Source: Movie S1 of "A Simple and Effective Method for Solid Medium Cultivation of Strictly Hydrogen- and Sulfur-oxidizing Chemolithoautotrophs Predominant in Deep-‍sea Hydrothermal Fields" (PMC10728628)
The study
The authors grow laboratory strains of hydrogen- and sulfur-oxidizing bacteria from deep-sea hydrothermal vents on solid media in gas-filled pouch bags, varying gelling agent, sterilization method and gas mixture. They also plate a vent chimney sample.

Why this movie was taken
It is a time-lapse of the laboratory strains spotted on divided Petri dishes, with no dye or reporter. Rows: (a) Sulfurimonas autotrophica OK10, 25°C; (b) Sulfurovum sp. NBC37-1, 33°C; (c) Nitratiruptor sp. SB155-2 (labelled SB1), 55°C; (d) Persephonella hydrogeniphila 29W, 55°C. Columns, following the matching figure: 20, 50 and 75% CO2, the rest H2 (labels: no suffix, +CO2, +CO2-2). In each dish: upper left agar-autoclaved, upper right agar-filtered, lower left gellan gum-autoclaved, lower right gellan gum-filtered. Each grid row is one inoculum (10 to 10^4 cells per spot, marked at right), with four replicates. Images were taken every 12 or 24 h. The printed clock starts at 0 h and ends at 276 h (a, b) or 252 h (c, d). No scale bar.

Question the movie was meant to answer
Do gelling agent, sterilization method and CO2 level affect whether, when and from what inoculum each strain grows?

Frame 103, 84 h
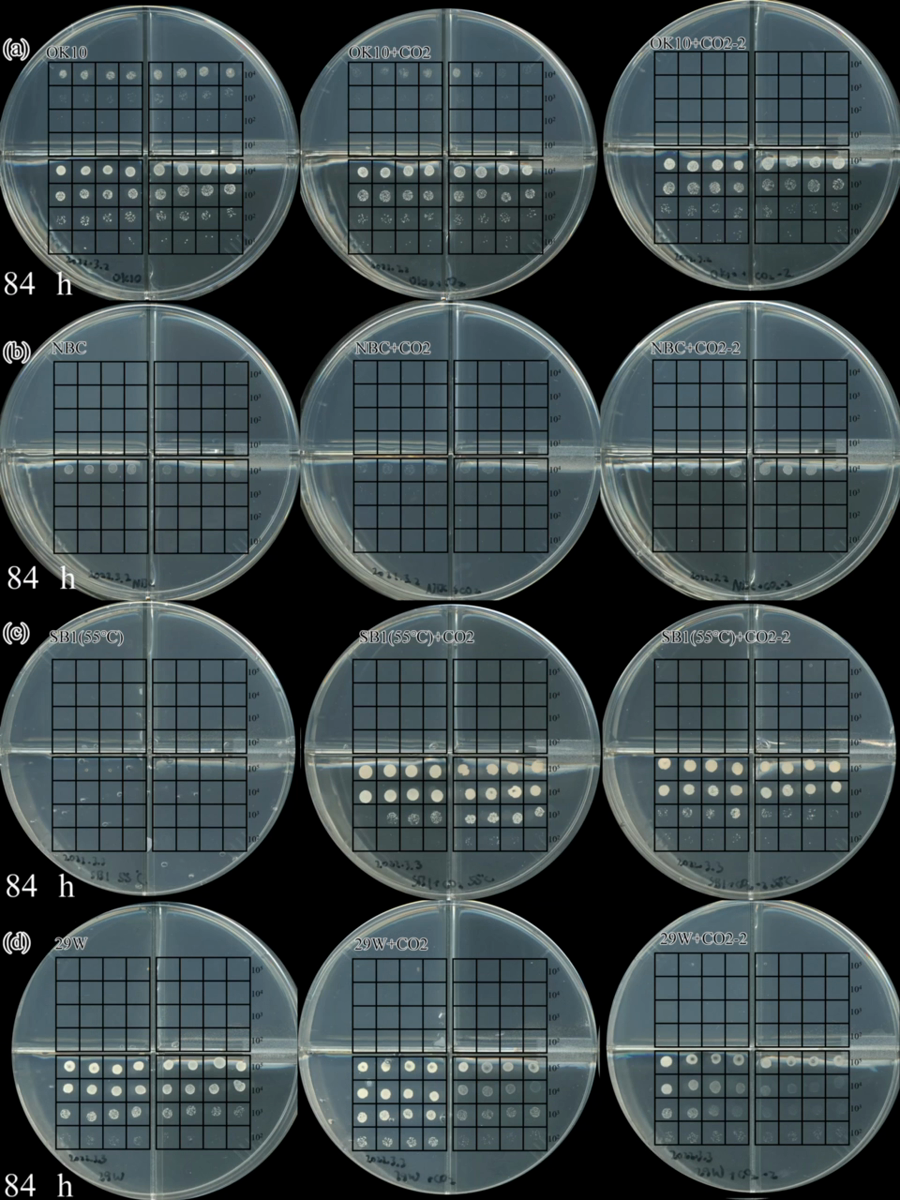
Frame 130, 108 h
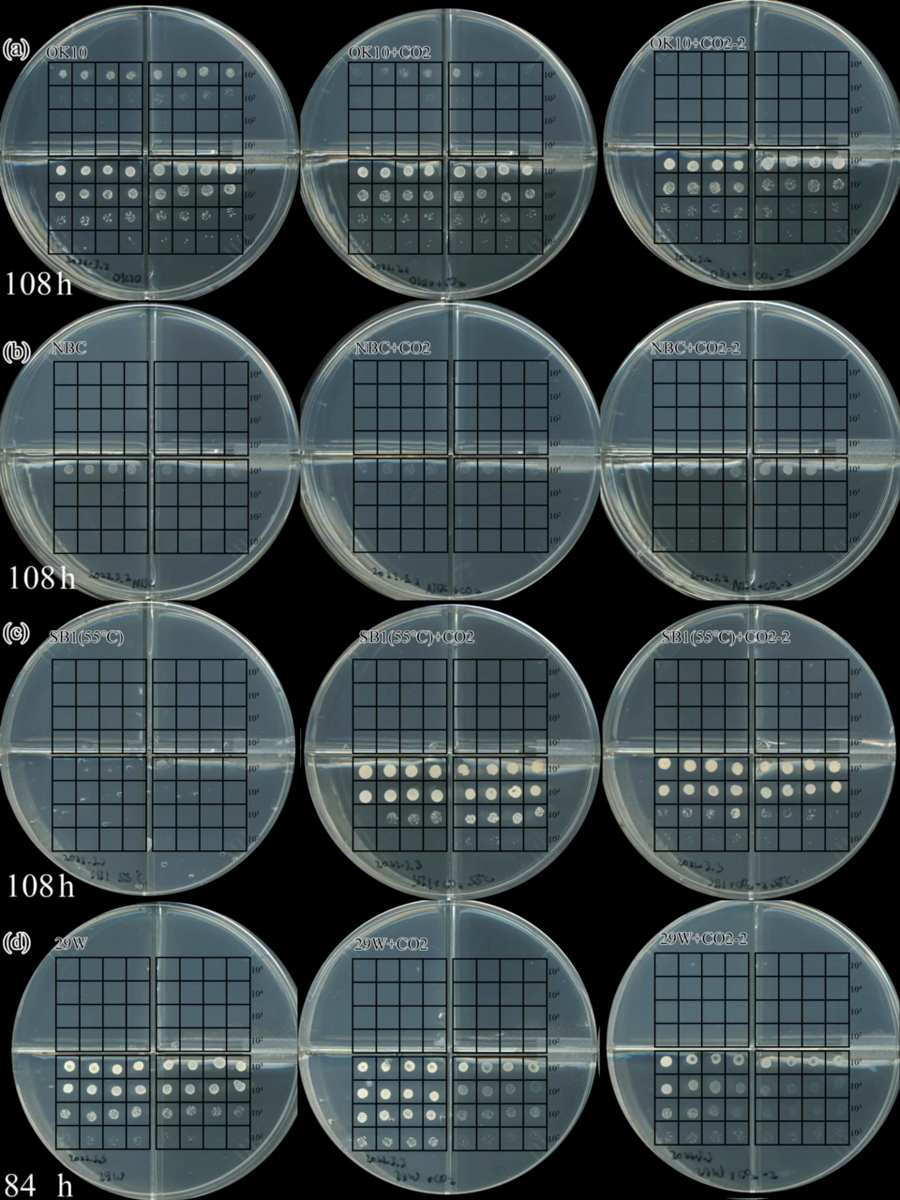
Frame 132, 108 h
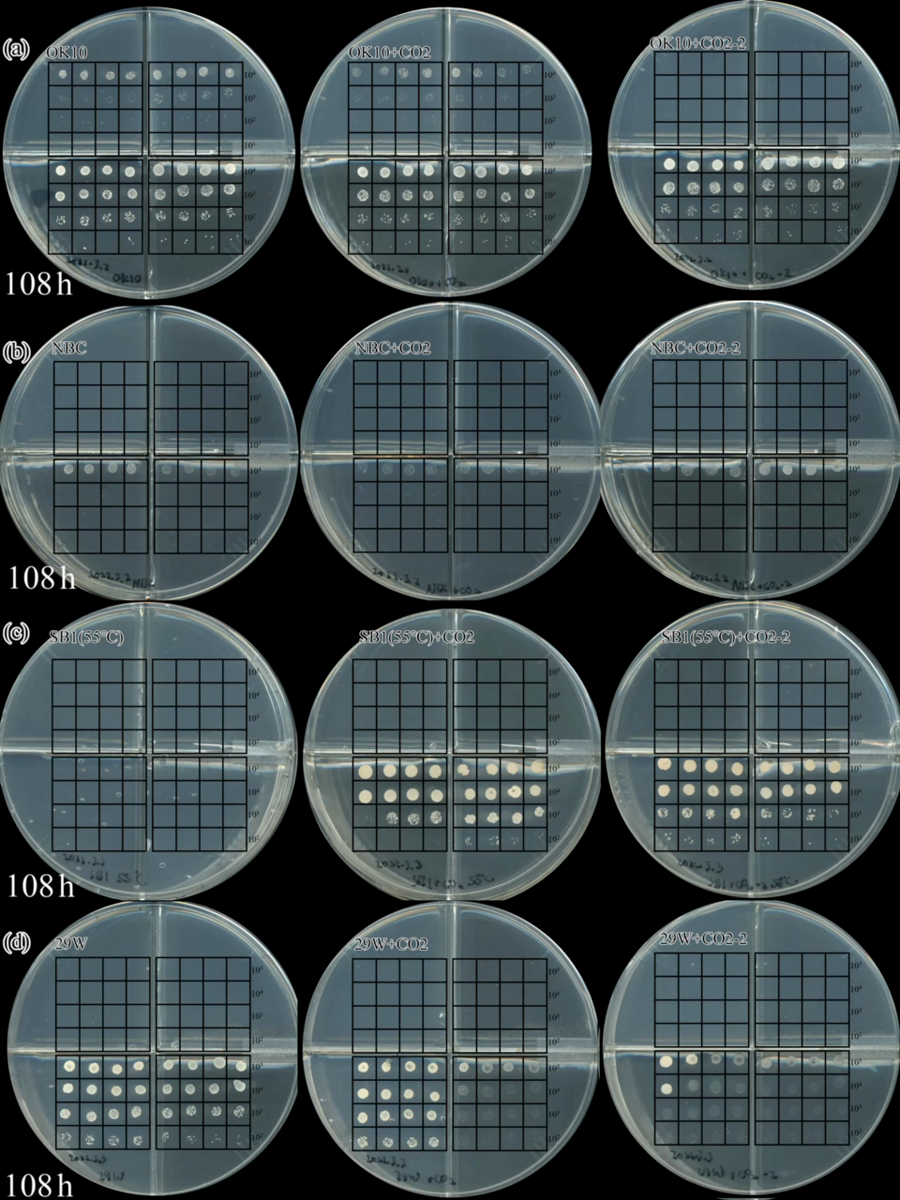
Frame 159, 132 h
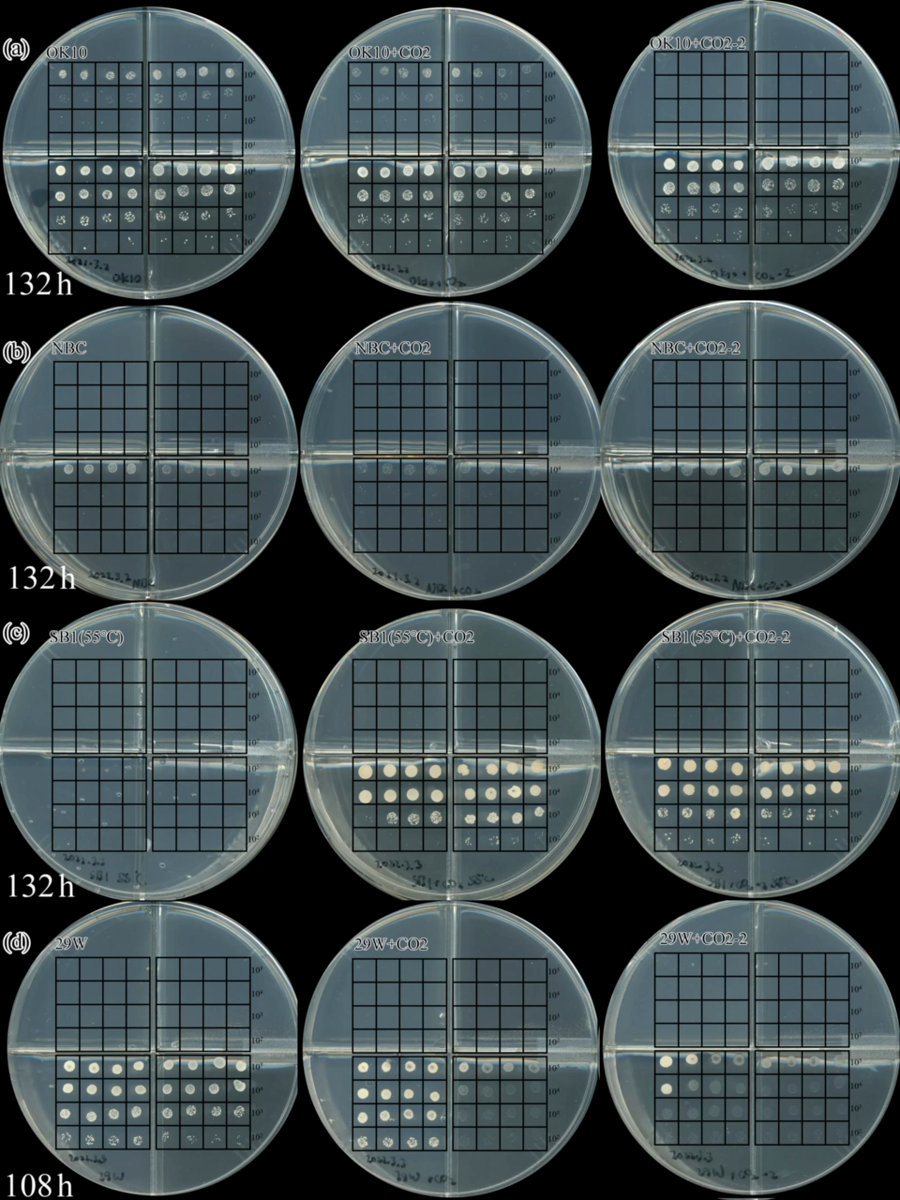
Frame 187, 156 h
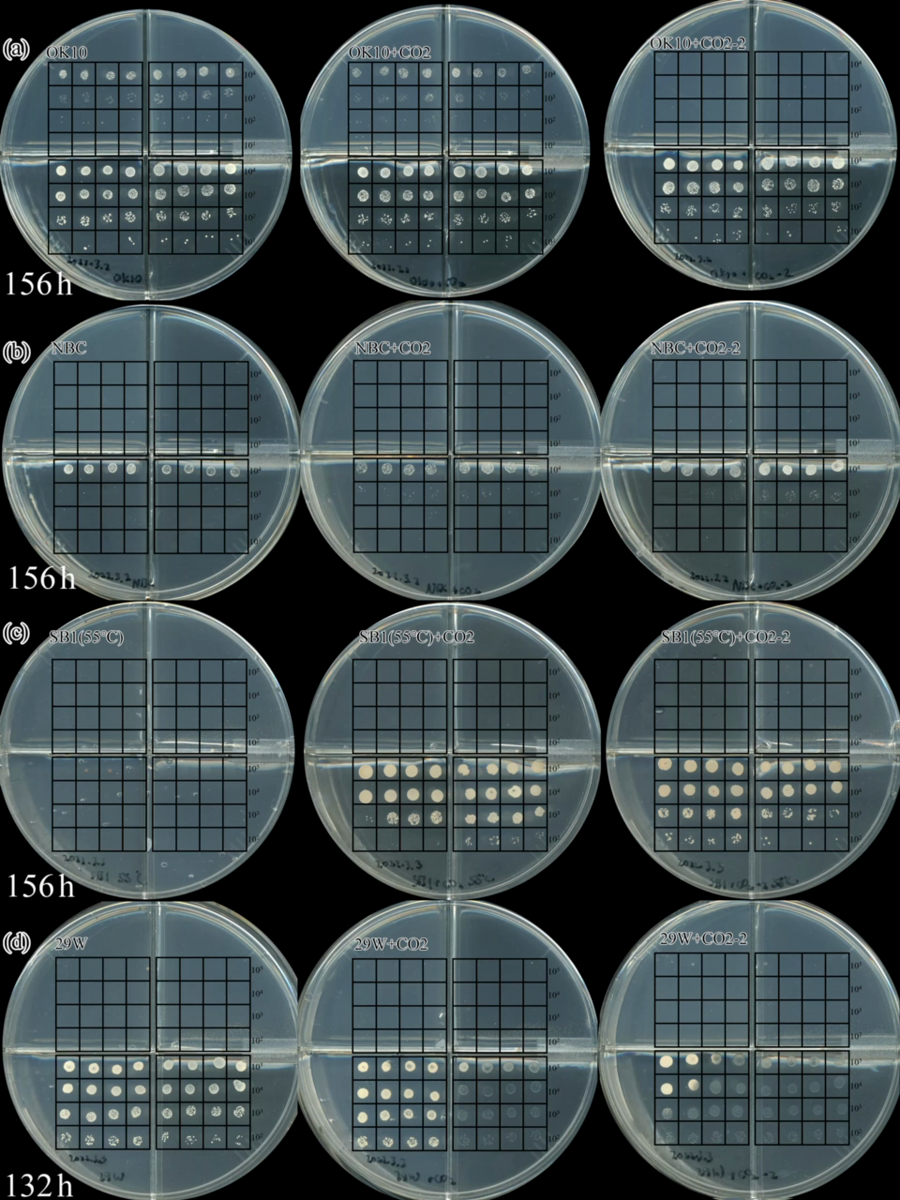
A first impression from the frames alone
Faded lawns turn opaque again as a front crosses dilution rows. Seen: the lawns thin by 84 h. One corner spot is fully opaque by 108 h, then adjoining spots in the first to third dilutions become dense stepwise until about 204 h. Some become opaque first on the side facing dense neighbours, while spots farther in stay thin. Growth timed by inoculum should advance row by row, not outward from a corner. Inference: a local gradient (gel drying, gas or oxygen entry, pH) switches spots between a translucent and an opaque state. Sulfur deposition, a surface matrix or regrowth of survivors are candidates. A biological signal or a phage-resistant variant spreading is conceivable but less supported.

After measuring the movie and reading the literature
Some faded colony spots revive from one corner
On one quarter-dish of a deep-sea vent bacterium under very high carbon dioxide, eight growth spots faded and five of them turned dense again in a diagonal order starting near a corner spot that never faded, but with a single quarter-dish it cannot be told whether the dense spots or a gradient in the dish caused it.

What cannot be tested comes first: this is one quadrant of one dish, with no repeat, rotation, pH map or viable count. The cause of the pattern is therefore open.

Persephonella hydrogeniphila was spotted on gellan in four dilutions under three CO2 levels. At 20% CO2 spots grew dense and stayed so. At 50%, the autoclaved quadrant stayed dense while the filtered one faded for good. At 75%, both quadrants faded, and only the autoclaved one partly recovered.

The recovery is real. With exposure correction, 8 of 16 spots in that quadrant fell by at least 20 grey levels and 5 of those 8 later rose by 42 to 105; two of the five became only half opaque. In the two other fading quadrants 0 of 12 and 0 of 8 revived. The outer spot of the densest row was dense from 36-48 h and never faded, which corrects the first reader; the spot below it never faded either. Two spots equally far from that corner, with inocula differing 100-fold, turned opaque in the same frame. Late brightness follows distance from the corner spot (rho -0.95) and not distance from the rim (-0.06). Four of four half-opaque spots are brighter on the up-left side, facing the dense group. After 204 h those farthest out weakened again.

Two explanations remain nearly level. In local rescue, dense spots improve the gel and revive survivors nearby. Gel pH of 5.7 at 75% CO2, against a growth range of 5.5-7.6 and an optimum of 7.2, makes acid stress plausible, but this is inference, and filtered gellan at the same CO2 did worse. In the rival, a gradient runs diagonally from the outer corner. A plain diagonal fits the late brightness as well as distance from the dense spot (-0.955 against -0.937), the outer corner predicts the bright sides slightly better (12 against 18-19 degrees), and row 2 declines left to right at 60 h in all three dishes. I lean to rescue, 45 to 40, on the equal switch times and sharp one-sided conversion. Opaque spots match ordinary dense growth in level and colour, so no special sulfur or matrix state is needed.

The paper shows one still in Fig. 1D without comment, captioned 60 h although it matches about 156 h in the movie. Its text says higher CO2 enhanced growth and leaves the fading out. Collective survival and late growth beside detoxifying colonies are known. What is left is a single, unreplicated case in a vent chemolithoautotroph.

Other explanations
1. Physical gradient along the diagonal or from the outer corner, fixed or slowly moving (residual oxygen, gel depth, moisture, gas), about 40%. For: row + column fits -0.955 against -0.937 for r1c1; outer corner gives the smallest bright-side error, 12 degrees; at 60 h row 2 falls left to right across the septum in all three dishes (75%: 99, 66, 50, 39 | 41, 32, 22, 17; 50%: 124, 114, 108, 111 | 63, 47, 44, 36; 20%: 109, 103, 99, 93 | 83, 76, 71, 64). Against: row 3 lacks this trend at 20% (28-42 rising) and in part at 50% and 75% right; r4c1, near the rim, never switched; rim distance has no relation (-0.06).
2. Left-right gradient plus each spot's own inoculum, no interaction, about 5%. For: gives the same diagonal. Against: inoculum does not explain the upward part of the bright sides (114-150 degrees) or r1c3 = r3c1.
3. Phage-resistant or mutant regrowth, about 4%. Against: ordered, one-sided conversion, no random papillae.
4. Sulfur deposition as main cause, about 3%: no opacity on bare gel, same tone at 20% CO2; chemistry untested.
5. Spreading contaminant, about 2%: no growth seen between spots.
6. Lighting artefact, about 1%: opposite changes in neighbouring spots in one frame; stable gel.

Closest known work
Nearest opened: PMC5868856 (passages). Same: bacteria that improve pH for themselves need a minimum density to survive, so survival is collective. Differs: shaken liquid cultures with daily dilution, other species, no spots reviving in order.
PMC4817691 (passages opened). Same: late-appearing E. coli colonies grow near colonies that detoxify the agar, attributed to dormant survivors. Differs: two strains and an antibiotic.
PMC13584200 (passages opened). Same: autoclaved gelling agents including gellan can inhibit. Differs: nitrifiers; the passages read describe no rescue between spots.
PMC10250642 (opening in search list only): autolysis in Pseudomonas colony biofilms.
PMC10728628 (source, opened): a still of the pattern without description.
Left as new: ordered revival of 5 of 8 faded spots of one vent strain, in one quadrant. Nine searches found no earlier report; this does not prove absence.

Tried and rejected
Rim distance as driver (rho -0.06). Inoculum alone (R2 0.34). Exposure and splices. Off-grid origin search: does not single out r1c1, counted against rescue. Earlier uncorrected fall-then-rise test at 15 levels flagged 5 spots in 20% filtered gellan; after exposure correction none there rises 30. Bright-pixel area: r3c2 and row 1 contaminated by grid lines, not used. Automatic grid for Nitratiruptor failed.

